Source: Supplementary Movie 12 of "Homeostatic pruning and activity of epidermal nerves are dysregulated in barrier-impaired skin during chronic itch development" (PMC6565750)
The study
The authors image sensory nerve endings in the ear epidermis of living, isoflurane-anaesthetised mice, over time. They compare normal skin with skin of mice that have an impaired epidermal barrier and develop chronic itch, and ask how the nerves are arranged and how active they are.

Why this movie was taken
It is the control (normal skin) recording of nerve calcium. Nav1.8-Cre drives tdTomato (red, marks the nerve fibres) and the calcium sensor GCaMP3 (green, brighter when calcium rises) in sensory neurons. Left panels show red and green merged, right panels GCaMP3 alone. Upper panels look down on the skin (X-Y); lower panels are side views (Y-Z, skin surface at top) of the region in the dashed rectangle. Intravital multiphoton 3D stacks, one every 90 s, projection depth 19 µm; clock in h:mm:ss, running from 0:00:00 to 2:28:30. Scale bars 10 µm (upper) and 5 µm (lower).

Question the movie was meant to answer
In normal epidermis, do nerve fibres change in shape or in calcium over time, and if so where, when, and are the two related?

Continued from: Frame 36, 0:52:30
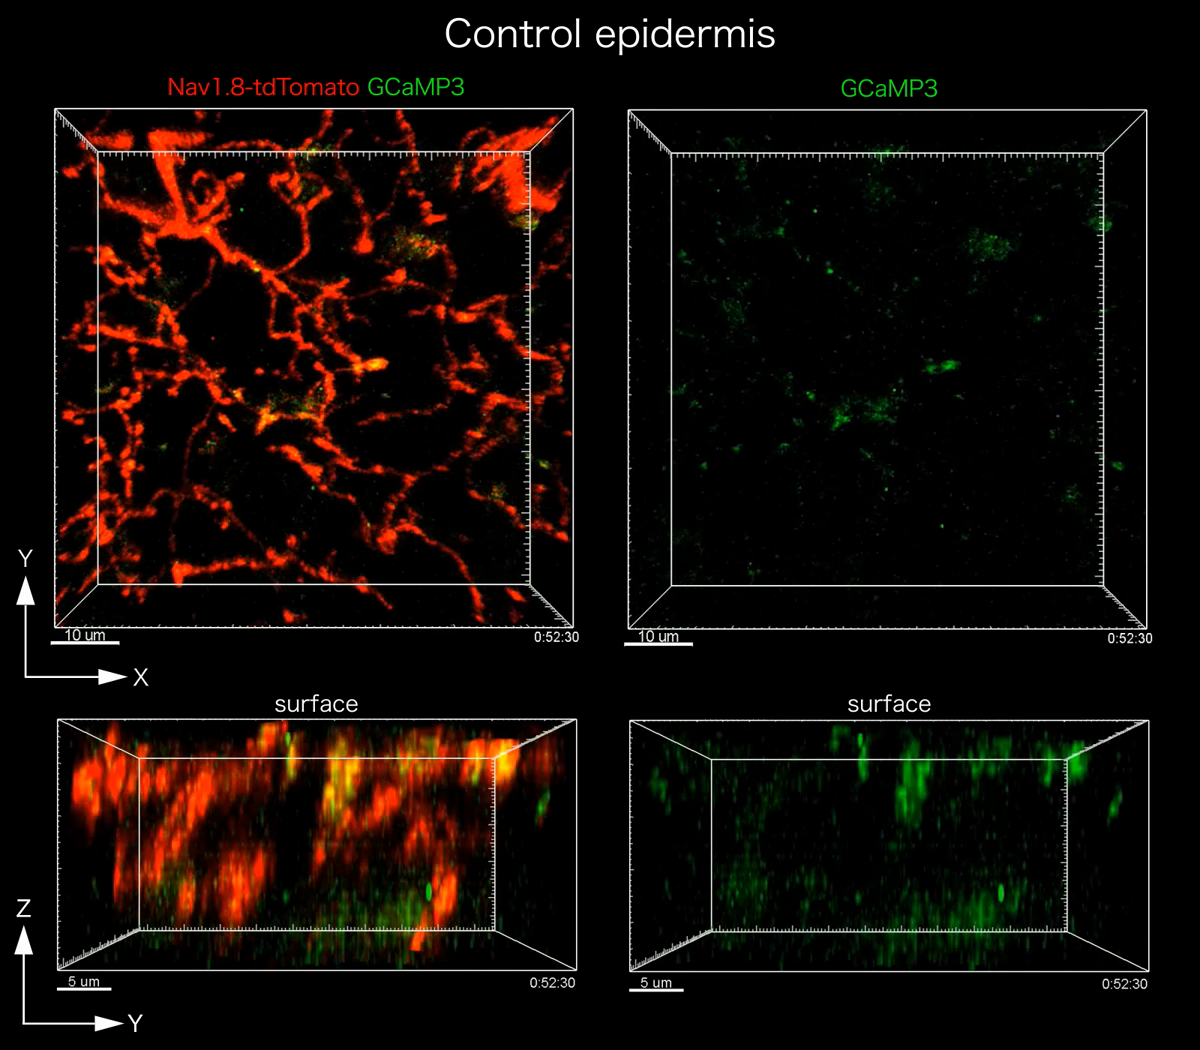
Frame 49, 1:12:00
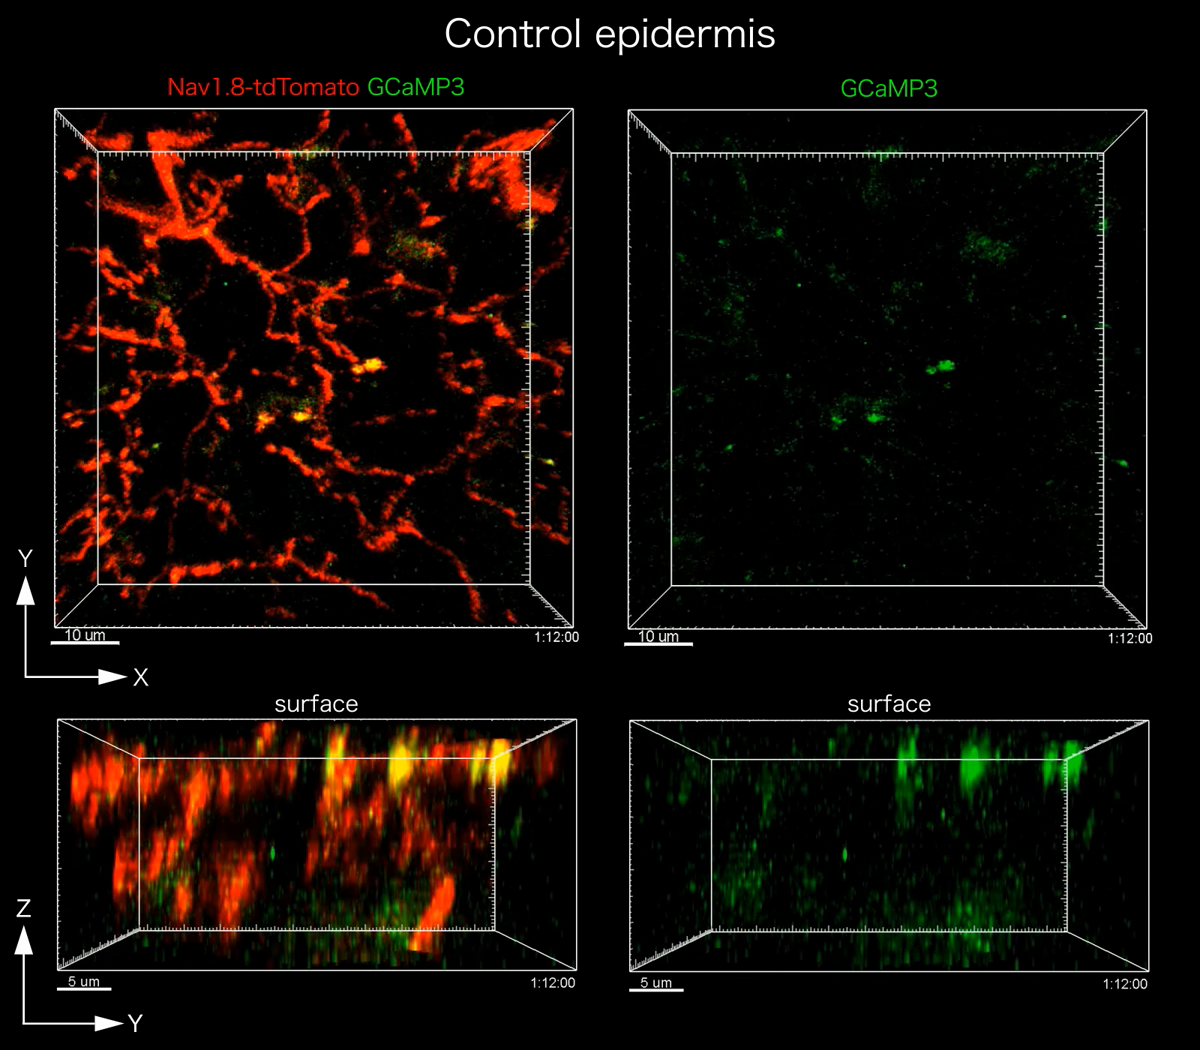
The superficial endings hold their calcium rise for about 20 minutes, and it becomes concentrated in a few distal pieces. One spike or burst would not keep GCaMP3 raised this long, so prolonged calcium entry, repeated activity or failing calcium clearance is more likely. The small third tip clears first, after about 1:04, and its tdTomato shrinks to a trace of its earlier self. By 1:12:00 the signal sits in three compact sites just beneath the surface. One of them has clearly brightened and a weaker neighbour has faded, while the deeper shafts stay dim.

Shape now changes at the same places. The short branch beside the central patch breaks into beads by about 1:03:00, then into two bright spots with little tdTomato between them, and the blunt end becomes shorter and lumpier. The main arbor persists, so this looks like local tip fragmentation, perhaps pruning. In severed sensory axons in culture, calcium rises just before fragmentation and activates calpains that dismantle the cytoskeleton [PMC8973397]. Calcium rose before the clear beading, but that order does not prove cause, and indicator concentrated in swollen beads could add brightness.

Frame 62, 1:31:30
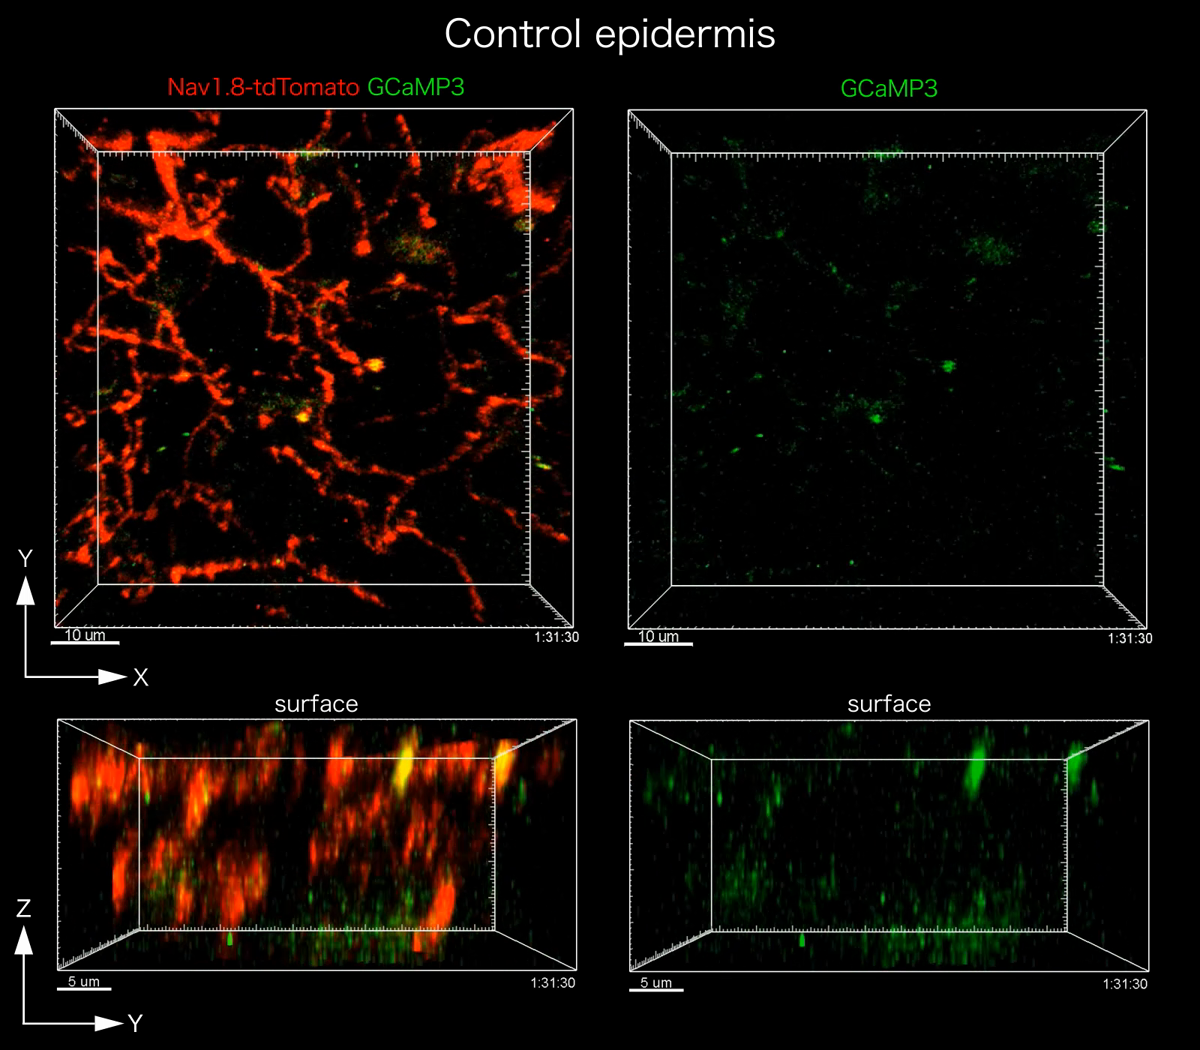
The superficial endings now divide: calcium falls in some distal pieces but stays high in two compact ones. Beside the central patch, GCaMP3 fades from one bead to near background by about 1:21:00, while its tdTomato remains and the neighbouring bead stays bright. In the side view, one superficial segment likewise loses its signal over roughly 6–9 minutes. Because tdTomato stays, these pieces probably cleared their calcium rather than burst or left the imaged depth; general bleaching would not spare their neighbours. Raised calcium therefore does not always lead to prompt loss of a fragment. The small third tip, which cleared first, does lose nearly all its tdTomato by 1:31:30, so it was probably pruned or withdrawn.

The blunt end, two-lobed at 1:12:00, becomes one rounded calcium-high spot by about 1:18–1:21, while the smaller lobe keeps tdTomato and loses calcium. From about 1:16 the neck behind it drops close to background in most stacks, so the rounded end has probably separated from its fibre, although the gap is at the limit of resolution. The two persistent sites have now been active for about 40 minutes, perhaps because of damaged membrane or failing calcium pumps. Deeper shafts stay dim and the main arbor holds, so any pruning remains confined to tips.

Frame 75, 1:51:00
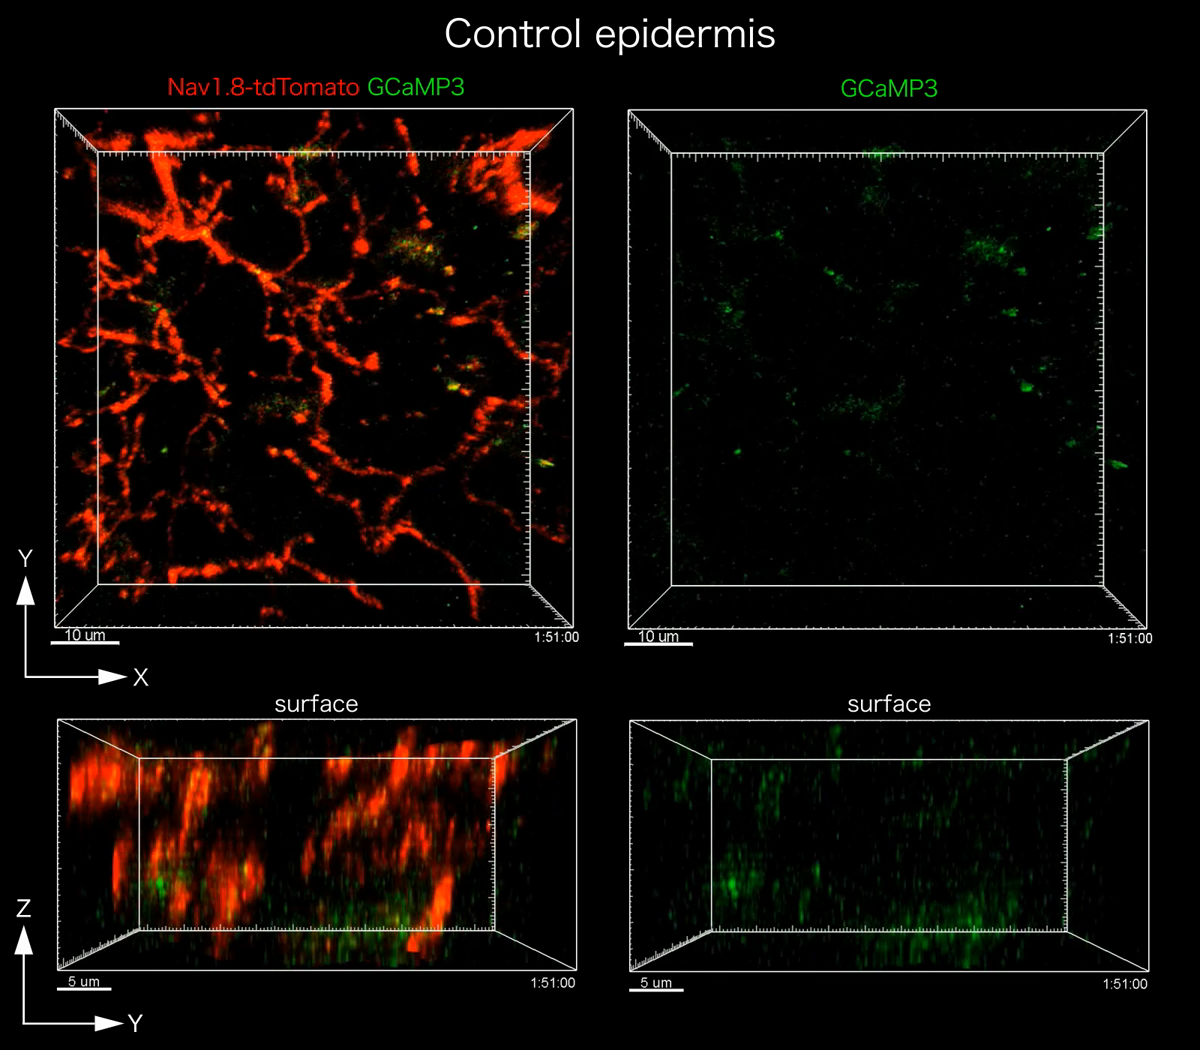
The superficial endings end their first calcium episode while a second begins nearby. The blunt tip dims mostly between 1:31:30 and 1:37:30, and the last bead beside the central patch reaches background by about 1:45, roughly 55 minutes after onset. The tip keeps its tdTomato and stays rounded, so it probably restored low calcium rather than burst, which weakens my suggestion of lasting membrane damage or pump failure there. The bead that cleared early has lost most of its tdTomato by 1:51:00, while its neighbour has dimmed little more than the whole field. Such fragments may be degraded or engulfed; in adult zebrafish skin Langerhans cells take up most axon debris [PMC10110399].

From about 1:36, GCaMP3 rises along thin twigs on the other side of the large fibre-free gap: first in a looped twig, then in a long thin fibre and a small upper stub, spread over about 20 µm. It follows lines already marked by tdTomato, peaks near 1:46–1:48, and by then is broken into separate spots. This looks like a second group of twigs fragmenting with raised calcium. The long fibre was already faint and patchy before its calcium rose, so here the rise may come late in the loss.

By 1:49:30–1:51:00 the rounded tip becomes angular as a short protrusion appears on one side, perhaps early outgrowth. The main arbor holds.

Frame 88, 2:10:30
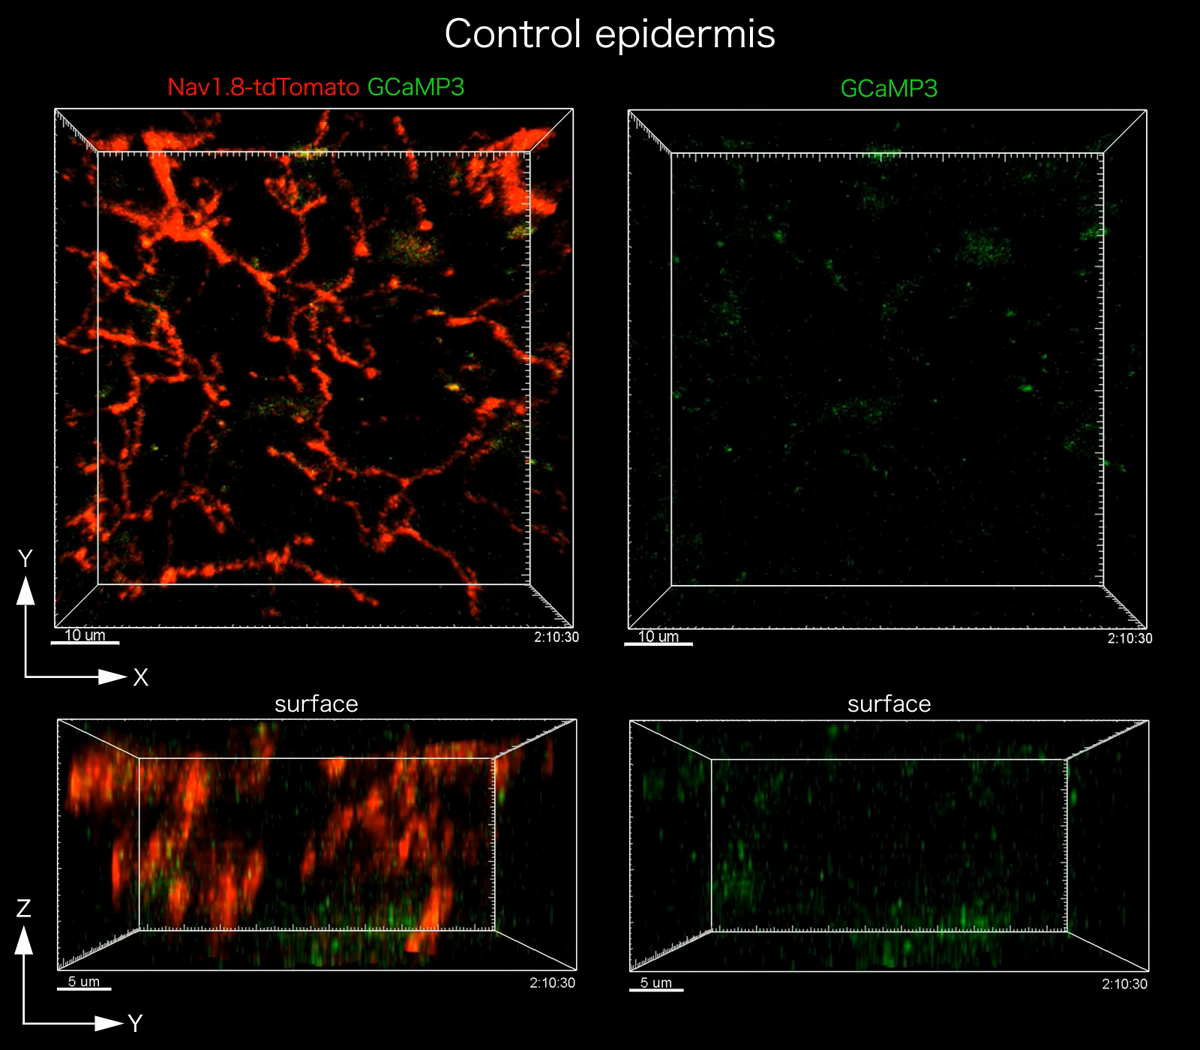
The endings now rebuild while pruned pieces fade. Where the blunt tip was active, its parent fibre sends out a new thin process that curves away from the rounded remnant. It is distinct by 1:54–1:57, and its front advances about 2 µm between 1:51 and 2:10:30, near 0.1 µm per minute. The rounded remnant is left behind beside it and shrinks. The stepwise advance over successive stacks favours outgrowth over a fibre drifting into focus. The new process carries no visible GCaMP3 signal, so this growth does not need a sustained calcium rise at this sensitivity. The remaining bead beside the central patch also dims clearly, which fits slow breakdown or removal.

Across the fibre-free gap, the calcium-high fragments fade one by one. The middle pieces of the looped twig and the upper stub fall to about half by 1:55–2:02, while the brightest piece of the loop stays high through 2:10:30. Their tdTomato weakens without the pieces rejoining into a line, as expected of a twig that has come apart into separate compartments. The formerly active tips do not reactivate, and neighbouring shafts stay dim, so neither episode has spread into wider degeneration. The main arbor holds.

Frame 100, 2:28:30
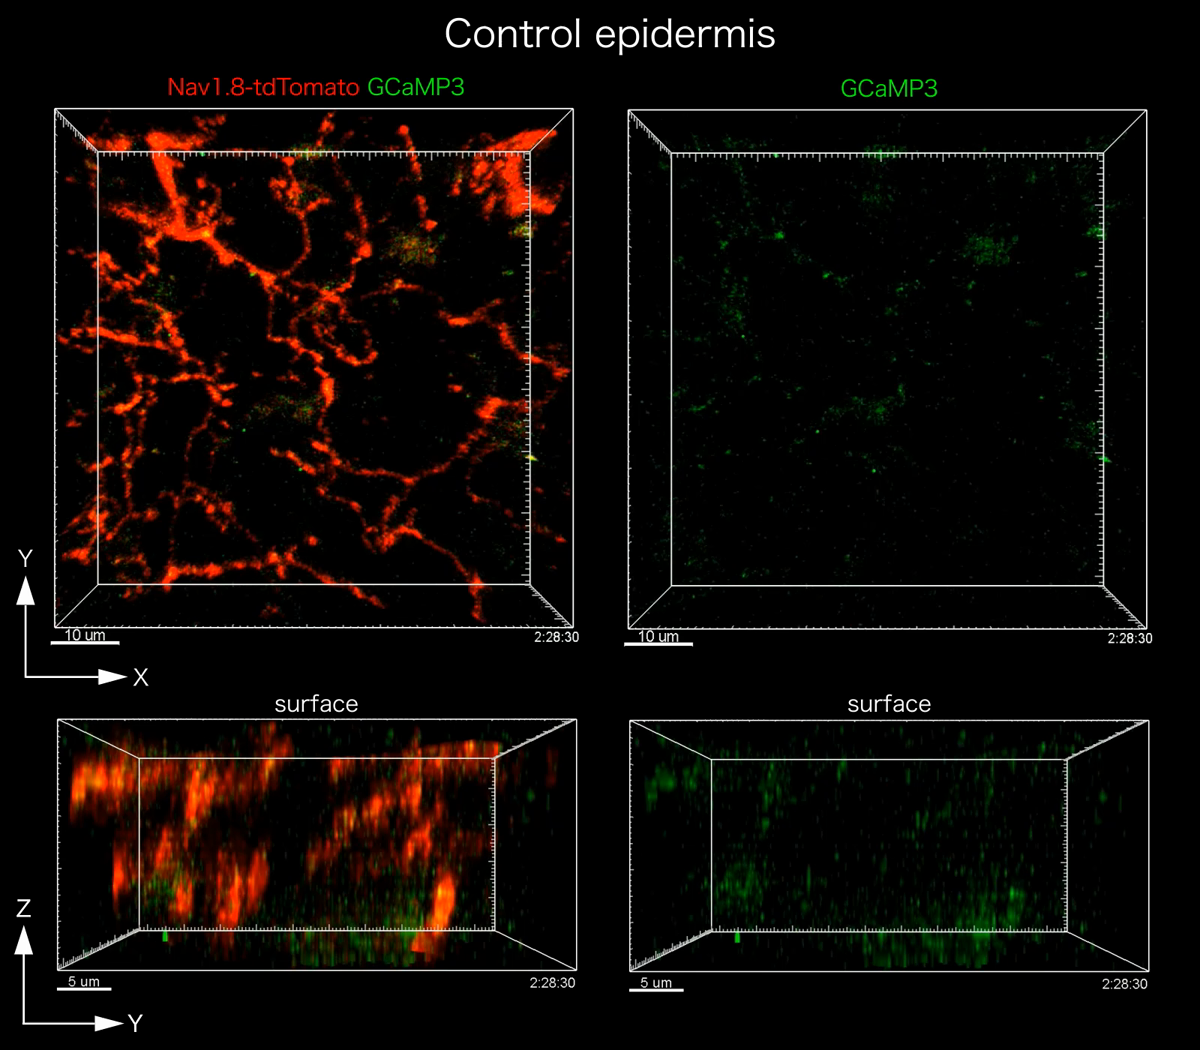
The endings finish with both calcium episodes over and with new growth in place of one lost tip. The new process from the blunt fibre continues to about 2:18, having advanced some 4 µm in 30 minutes, and its front meets a faint fibre reaching toward it from a neighbouring branch, so the two nearly close an arc. Whether they join or only overlap is not resolved. The rounded remnant beside it fades and is almost gone by about 2:24, and the last bead beside the central patch fades by about 2:20. Neither shows a new calcium rise.

Across the fibre-free gap the last calcium-high fragment falls to half by about 2:16 and to background by 2:22:30, about 45 minutes after that episode began, and little tdTomato remains of those twigs. A short side twig on the long fibre at the field edge thins until its end bead looks detached at 2:28:30, but fine connections flicker with focus, so this loss is uncertain.

Overall, this normal epidermis keeps a stable arbor while its superficial tips turn over. Two local calcium episodes each overlapped with beading and loss of fine twigs, and one site then regrew. That association suggests a role in pruning but does not prove cause.

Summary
Nav1.8-lineage free endings climb between keratinocytes and spread just beneath the surface, where they can sense stimuli and keratinocyte signals. Over 2.5 hours the endings kept their main branches and junctions, while fine superficial tips were lost and one regrew. Until 0:49:30 GCaMP3 stayed at a faint resting level, with only flickers.

By 0:51:00 calcium had risen in a blunt tip, a short neighbouring branch and a third small tip, in the upper parts of climbing fibres, while deeper shafts stayed dim. The branch broke into beads at about 1:03–1:12, and the tip rounded up by about 1:18–1:21. Calcium fell piece by piece and reached background by about 1:45. From about 1:36 a second rise followed a group of thin twigs across the fibre-free gap, broke into spots by 1:46–1:48 and ended by about 2:22. The pieces slowly lost their tdTomato. From about 1:48 the blunt tip's parent fibre grew a new process past the fading remnant, about 4 µm in 30 minutes.

This looks like local pruning and replacement of tips within a stable arbor. It may let endings adjust as keratinocytes move outward, though keratinocytes were not labelled.

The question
Answered for this field. Fibres in normal epidermis change both shape and calcium, mainly at superficial tips. The 0:52:30 frame shows the first calcium rise, 1:31:30 its rounded, calcium-high remnants, 1:51:00 the second fragmented group, and 2:10:30 and 2:28:30 the new process; 0:00:00 and 0:13:30 give the baseline. Calcium and shape are linked in place and overlap in time in both episodes, which lasted about 55 and 45 minutes. In the first, calcium preceded clear beading by about 10 minutes; in the second, the long twig was already faint and patchy before its calcium rose. So the order differs and cause is not shown. Growth of the new process, and a doubtful tip loss near the end, came without a visible calcium rise. Stacks 90 s apart miss brief spikes, and tdTomato across the field roughly halves, so small losses are uncertain.

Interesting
First, calcium rose at three tips up to about 20 µm apart between 0:49:30 and 0:51:00, and again in several twigs about 20 µm across within minutes of 1:36. A keratinocyte event or a shared parent axon could trigger each. The timing is fairly certain, the trigger unknown. Faster imaging with a keratinocyte calcium sensor and single-axon labelling would separate these.

Second, in the first episode calcium stayed in the upper endings while the shafts remained dim. The endings may meet a special environment there, perhaps near tight junctions. I am fairly confident of the depth pattern, though weak shaft calcium could escape GCaMP3. Live tight-junction labelling and a more sensitive indicator would test it.

Third, neighbouring pieces cleared calcium at different times, one bead by about 1:21 and another only by about 1:45, and a new process grew beside a remnant that was fading. The pieces may be separate compartments, cut off from a healthy parent fibre that can regrow. The timing is clear, the separation partly a guess. Photobleaching one bead and watching for tdTomato recovery would test continuity; calpain inhibition would test whether calcium drives the breakup.

